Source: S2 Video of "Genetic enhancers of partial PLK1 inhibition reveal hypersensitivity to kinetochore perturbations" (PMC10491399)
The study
The authors look for genes that human cells come to depend on when the mitotic kinase PLK1 is only partly inhibited, and then film cell division after depleting some of these genes, with or without a low dose of a PLK1 inhibitor.

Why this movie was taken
It is one of a set of live movies comparing control and gene-depleting siRNAs, each with solvent (DMSO) or inhibitor. Here hTERT RPE-1 cells (human retinal pigment epithelial cells) received non-target control siRNA plus the PLK1 inhibitor BI2536 at its IC30 for proliferation (5 nM); filming was done about 72 h after the first transfection and drug addition. Histone H2B-GFP marks DNA/chromosomes (green) and α-tubulin-mRFP marks microtubules (shown in magenta). Single panel, spinning-disk confocal, 40X oil objective, one image every 5.5 min; the printed clock runs from -27.5 to 176.0 min, with time zero set at nuclear envelope breakdown, judged by tubulin entering the nuclear area, in the cell being followed. That cell is not marked in the frames shown. No scale is given.

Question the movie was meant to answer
How does mitosis proceed, and with what timing, in a cell given control siRNA and this dose of BI2536?

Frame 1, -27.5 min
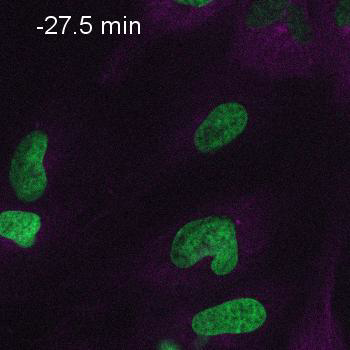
These RPE-1 cells are about to test how much PLK1 activity a human cell needs to divide. In a normal division, PLK1 helps centrosomes mature and separate, recruiting γ-tubulin so that they nucleate more microtubules. It then stabilises kinetochore-microtubule attachments, and later helps cue cytokinesis. Strong inhibition typically gives monopolar spindles and a checkpoint arrest. At 5 nM BI2536 inhibition should be only partial, so a bipolar spindle may still form, perhaps with slow or imperfect chromosome alignment. With control siRNA, this cell shows what the drug does alone.

At 27.5 min before nuclear envelope breakdown, every clearly visible cell is still in interphase or, at most, very early prophase: H2B-GFP fills smooth-edged nuclei with finely mottled chromatin and no condensed threads, and α-tubulin remains outside them, so the envelopes are intact. The large, deeply indented nucleus has a small, compact tubulin focus against its outer edge. It could be a centrosome, but a midbody remnant from an earlier division would look the same, and no aster of microtubules surrounds it, so it does not show which cell will divide. The indentation may be an irregular interphase shape, and one frame cannot tie it to the drug.

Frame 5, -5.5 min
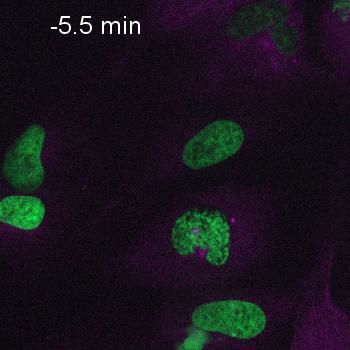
The deeply indented cell has entered prophase and is separating its centrosomes, which makes it very probably the one being followed. Its chromosomes are condensing, presumably through condensin activity as cyclin B-CDK1 rises: the H2B-GFP is still finely mottled at -16.5 min, is granular by -11 min as the nucleus shrinks by about a seventh, and is now a tightly packed set of short threads and granules. The neighbouring nuclei stay finely mottled, so this is that cell's own cell-cycle step. Partial PLK1 inhibition has not blocked mitotic entry here.

Tubulin gathers in the nuclear cleft as a single focus at -16.5 min, brightens by -11 min, and by -5.5 min has resolved into two, one in the cleft and one over the chromatin, about a third of a nuclear width apart. These are probably the two centrosomes parting as Eg5 slides the microtubules between them, a step PLK1 normally promotes; in other work on human cells, separated centrosomes also move to a central position under the flat prophase nucleus [PMC7262599]. The focus over the chromatin probably lies above or below the nucleus, since general tubulin entry has not occurred. The outer focus brightens to -11 min and then dims without growing an aster, so it is less likely to be a centrosome.

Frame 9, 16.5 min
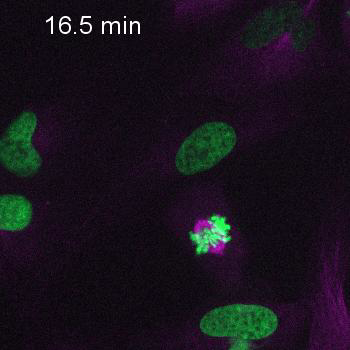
The cell has broken down its nuclear envelope and built a bipolar spindle, so the PLK1 activity left at 5 nM BI2536 is enough for two poles. At 0 min its chromosomes lose their smooth nuclear outline. By 5.5 min they radiate around two neighbouring tubulin masses, consistent with microtubules capturing kinetochores while the arms trail outward; a last group from one arm of the indented nucleus still lies apart, and is drawn in by 11 min. The masses then strengthen and move modestly apart, probably through Eg5 sliding of antiparallel microtubules. By 16.5 min they flank a broad, ragged chromosome band: congression is well advanced, but there is no tight metaphase plate. This timing alone shows no clear delay. The cell body has also drawn in, as expected of mitotic rounding.

The poles arise from the two tubulin foci that had already parted in prophase: their spacing just after envelope breakdown is about what it was before, and it increases only from 11 min. So centrosome separation was under way before the envelope opened. The small outer focus builds no visible aster and is no longer seen at 16.5 min; it may be a midbody remnant.

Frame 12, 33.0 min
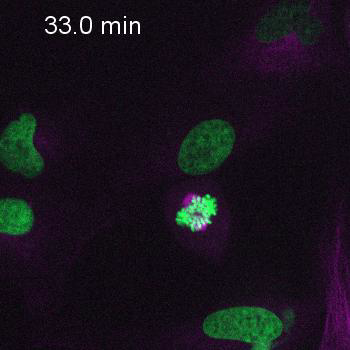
The cell is still held before anaphase 33 min after envelope breakdown, and its chromosomes have not kept a tight plate. At 22 min they had gathered into a compact band across the spindle, close to metaphase, and the band is still narrow at 27.5 min. By 33 min it has opened into a broad rosette around a chromatin-poor, tubulin-containing centre, about half as deep again along the spindle axis, with both poles partly hidden.

The spindle may have tipped, since a plate seen obliquely can look like a ring. Tipping should also shorten the distance seen between the poles, yet that distance has not shortened, so some chromosomes have probably also spread along the axis; one optical plane cannot give the share of each. Weakened kinetochore attachments under reduced PLK1 activity could allow such spreading, but the study's DMSO control cell shows a milder version, its compact band at 22 min broadening from 27.5 min, so the drug need not be the cause. The whole spindle has also shifted toward the neighbouring oval nucleus, which fits cortical dynein pulling on astral microtubules or movement of the cell itself.

No sister chromatids have separated, so the spindle checkpoint is probably still restraining APC/C. This is not yet a delay: the DMSO cell, also before anaphase at 33 min, shows the same state.

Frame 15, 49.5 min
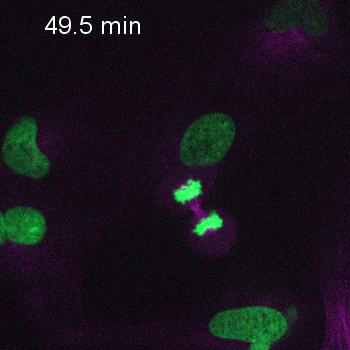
The cell has satisfied its spindle checkpoint, separated its sister chromatids and begun to divide, so partial PLK1 inhibition has not visibly slowed it. At 38.5 min its chromosomes still form one rounded, ring-like mass between two poles. By 44 min they are two sets, placing visible anaphase between those times, presumably after APC/C released separase to cut cohesin. The study's DMSO control cell separates its sisters between 44 and 49.5 min, one frame later, so this cell is not late. A few thin arms trail toward the midzone at 44 min; by 49.5 min they have drawn in, and no lagging chromosome or bridge shows in this plane. Any spreading of chromosomes in the earlier rosette was therefore resolved, or did no visible harm, before the sisters parted.

Tubulin now forms a narrow, waisted bundle between the compact chromosome sets, and the cytoplasm makes two lobes. The furrow has therefore probably ingressed and is gathering the antiparallel midzone microtubules. PLK1 normally helps recruit Ect2 there to activate RhoA, so the remaining activity appears sufficient to start cytokinesis. Abscission is still untested.

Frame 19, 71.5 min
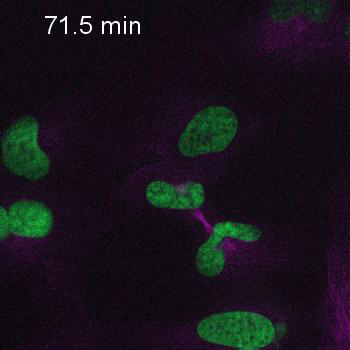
The two daughters are leaving mitosis, rebuilding interphase nuclei while still joined by a microtubule bridge. As CDK1 substrates are dephosphorylated, their chromatin decondenses: by 55 min the H2B-GFP is dimmer and less jagged, and by 71.5 min it fills larger, smooth-edged, mottled nuclei. Envelopes have therefore probably resealed, with nuclear import driving the swelling.

Both nuclei are lobed, and the daughter farther from the oval neighbour has bent into a V around a tubulin focus on its former pole side. That focus is probably its centrosome, whose microtubules may hold back the middle of the nucleus while its ends expand. The mother's indented nucleus could have had a similar origin, so lobing need not be a drug effect.

The midzone microtubules have become a slimmer, longer bundle as the daughters start to spread, consistent with a maturing intercellular bridge. It carries no visible H2B-GFP, and no micronucleus appears in this plane, so segregation still looks clean. The furrow has not regressed, but abscission has not been shown.

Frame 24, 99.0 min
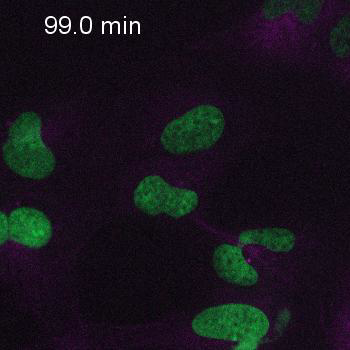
The daughters are moving apart while their bridge loses visible microtubules, as expected late in cytokinesis. The α-tubulin bundle is still dense at 77 min, then thins and dims about fivefold to a faint, longer strand at 99 min. Some microtubules may be depolymerising or being severed: in HeLa cells the bridge microtubules are cut about 90 min after furrowing, and the membrane well after that [PMC10908825]. Only some 50 min have passed since the furrow formed here, however, and a long bundle that tilts out of the optical plane would dim in the same way. With a continuous strand persisting and no membrane marker, neither severing nor abscission is shown.

Both nuclei keep enlarging, by roughly a fifth in area since 77 min, probably through continued import, and dark patches in the chromatin may be re-forming nucleoli. The nearer daughter's nucleus becomes a smoother bilobed shape. The V-shaped nucleus instead narrows at its bend to a thin neck between two broader lobes, around the tubulin focus and a small bright dot, perhaps a centrosome. The neck still carries about two-thirds of the nuclear H2B-GFP brightness, so this is one constricted nucleus. Microtubule forces could be thinning it. So clean sister separation need not guarantee a normal nuclear shape, and one cell cannot tie this to the drug.

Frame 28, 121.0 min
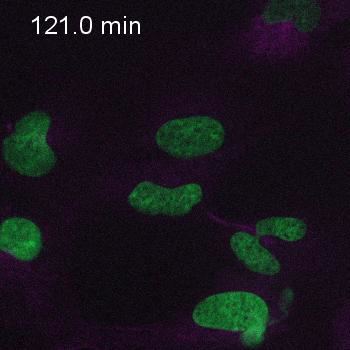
The daughters remain joined by a microtubule-containing bridge two hours after envelope breakdown, so abscission is still not shown. The α-tubulin strand is faintest at 104.5 min, but a denser segment appears at 115.5 min and a thin, continuous strand remains at 121 min. Such recovery means that a dim strand at one time can be one lying out of focus. The daughters are drawing slightly farther apart, probably by spreading and crawling on the substrate. In HeLa cells the bridge microtubules are cut about 90 min after furrowing on average and the membrane much later [PMC10908825]; only about 70 min have passed here, so this persistence does not indicate a PLK1-related defect.

The V-shaped nucleus keeps a narrow H2B-GFP link between its lobes at the bend facing the bridge, so it is constricted but not split. Its pole-side tubulin dot is lost after 104.5 min while diffuse tubulin remains in the cleft, probably because the centrosome moved out of plane. The sister nucleus lengthens into a shallow bilobed shape, perhaps as its cell flattens and elongates.

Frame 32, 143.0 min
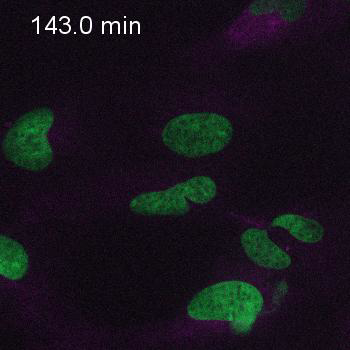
The neck of the V-shaped nucleus has thinned almost to nothing, leaving its lobes as two chromatin bodies with at most a trace of H2B-GFP between them. The link falls from about two-thirds of nuclear brightness at 121 min to a quarter at 126.5 min and a tenth at 132 min; it cannot be told from background at 137.5 min, and a faint trace is back at 143 min. The smaller lobe tapers toward the gap, suggesting stretching. Cytoskeletal pulling during spreading probably drew the lobes apart, and a fine chromatin thread moving through the focal plane would explain the trace, so an extremely constricted nucleus is likelier than a clean split. A tubulin dot reappears in the cleft, probably the centrosome.

The sister nucleus also deforms, gaining a sharp notch on its side away from the oval neighbour, so its earlier smoother shape was not final.

The bridge strand is distinct at 126.5 min, then fades, leaving a weak segment mainly near the constricted nucleus. Loss of microtubules on one side would fit approaching abscission, but the strand has dimmed and recovered before, so severing remains unproven.

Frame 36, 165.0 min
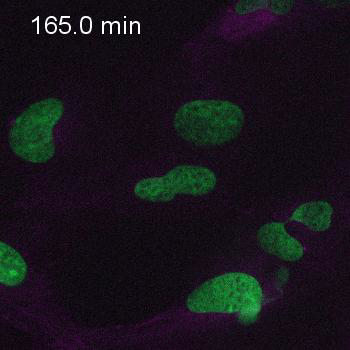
The V-shaped nucleus is probably still one highly constricted nucleus: a fine H2B-GFP link between its lobes strengthens to 18-30% of nuclear brightness from 148.5 to 159.5 min and remains at 165 min. A thread too thin to fill the optical section, drifting in and out of focus, fits this better than a split that later healed. Both lobes taper toward this neck, as expected if envelope and chromatin are under tension. The tubulin dot, probably the centrosome, now sits nearer the outer end of one lobe, so the constriction does not require the centrosome at the bend.

The sister nucleus relaxes instead. Its sharp notch opens from 154 min onward, leaving a smoother peanut shape. Such reversibility suggests changing cytoskeletal load, with lamina stiffness perhaps restoring shape, rather than a fixed segregation defect.

By 148.5 min the bridge strand is visible only along the half nearer the constricted nucleus; it is weak at 154 min and not discernible by 165 min. Meanwhile the gap between the two daughters' nuclei widens by about a third from 143 min, after staying nearly constant for 20 min. Release of a tether by abscission could explain both, but so could defocus and ordinary crawling; separation remains unproven.

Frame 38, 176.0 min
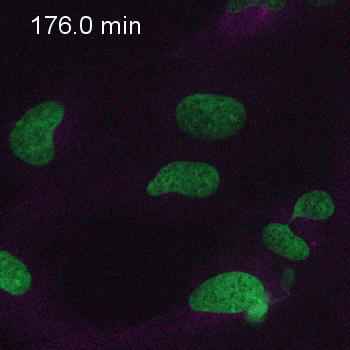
The lobes of the constricted daughter nucleus stay tethered as they draw slightly apart: a fine H2B-GFP thread spans the longer gap at 170.5 and 176 min, and both lobes taper into it. This supports one stretched nucleus, although an envelope marker would be needed to show that the thread is enclosed. The smaller lobe stays compact and rounded away from the thread, perhaps as lamina and chromatin stiffness resist the pull. The tubulin dot, probably the centrosome, now lies clear of the other lobe.

The sister nucleus keeps remodelling, from a peanut to a comma with a short, narrow tail, probably under changing cytoskeletal load.

No bridge strand is discernible, so abscission is possible but unproven. Overall, this cell at 5 nM BI2536 built a bipolar spindle, entered anaphase 38.5-44 min after envelope breakdown and began cytokinesis without visible lagging chromosomes. The study's DMSO control cell enters anaphase at 44-49.5 min, so this cell shows no delay. One daughter in that control also draws out a nuclear lobe, so nuclear deformation is not specific to the drug, although both daughters of another control-siRNA cell at this dose become two-lobed with a narrow waist. A modest effect on nuclear shape is possible; two drug cells and one control cannot show it.

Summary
PLK1 supports spindle-pole maturation, kinetochore attachment and the start of cytokinesis. With control siRNA and 5 nM BI2536, this RPE-1 cell still completed the visible steps of chromosome division. Its H2B-GFP became granular at -11 min and was condensed by -5.5 min, when one tubulin focus in the nuclear cleft had resolved into two, probably the separating centrosomes; its envelope broke down at 0 min. Those two foci became the poles of a bipolar spindle by 16.5 min, and the chromosomes formed a near-metaphase band at 22-27.5 min. By 33 min the band had opened into a rosette, perhaps through tilt but probably also through spreading of chromosomes along the axis, since the poles did not appear closer; sisters separated between 38.5 and 44 min. By 49.5 min the midzone was waisted, indicating furrowing. Chromatin decondensed and nuclei enlarged from 55 to 71.5 min, while a microtubule bridge joined the daughters. The bridge was last distinct along most of its length at 126.5 min, remained on one side to about 154 min, and was undetectable by 165 min, as the daughters moved farther apart. One daughter nucleus went through reversible shape changes; the other stretched into two lobes, tethered by a fine H2B-GFP thread at 176 min.

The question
Mitosis proceeds through a bipolar spindle (16.5 min), near-metaphase alignment (22 min), anaphase 38.5-44 min after envelope breakdown, furrowing by 49.5 min, and re-formed nuclei by 71.5 min. No lagging chromosome, bridge or micronucleus from this division is visible in this plane. The study's DMSO control cell enters anaphase at 44-49.5 min, so this cell shows no delay: at this dose, the remaining PLK1 activity supports a division of ordinary timing. The movie answers timing up to anaphase clearly for this one cell, to within the 5.5 min interval. It answers the rest partly: the 33 min rosette leaves alignment uncertain, although the DMSO band also broadens before anaphase, and abscission is unproven because the bridge may simply leave focus. A small average effect of the drug would need many cells in each condition.

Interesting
1. One daughter nucleus becomes two lobes joined by a thread (126.5-176 min) after apparently clean segregation. Both daughters of another control-siRNA cell at this dose also become two-lobed, while one daughter of the DMSO cell draws out a smaller lobe. Cytoskeletal pulling on a newly formed, soft envelope could cause this, with or without the drug. The stretching is clear; the cause, the drug's share and a continuous envelope are uncertain. Lamin and envelope markers in z-stacks, with brief nocodazole or LINC-complex disruption after anaphase, in drug and DMSO, would test it.

2. The V-shaped daughter nucleus bends around a tubulin focus at 71.5 min, and the mother's cleft held its tubulin foci in prophase; a kidney-shaped neighbour also has tubulin in its hollow. Centrosomal microtubules may shape RPE-1 nuclei even after mitosis; in other work, misplaced microtubules at telophase give lobulated nuclei [PMC4350100]. I am moderately sure of the association, not of causation. Centrin and lamin imaging, with centrosome ablation, would test it.

3. A faint H2B-GFP body emerges beside the large nucleus of the neighbour on the far side of the constricted daughter by 27.5 min and stays to 176 min; later a thin H2B-GFP strand appears to join the two. It could be a tethered micronucleus or a drawn-out nuclear lobe, but an out-of-focus nucleus or remnant is possible. My confidence is low; z-stacks, lamin and centromere staining, and micronucleus counts against DMSO would decide.

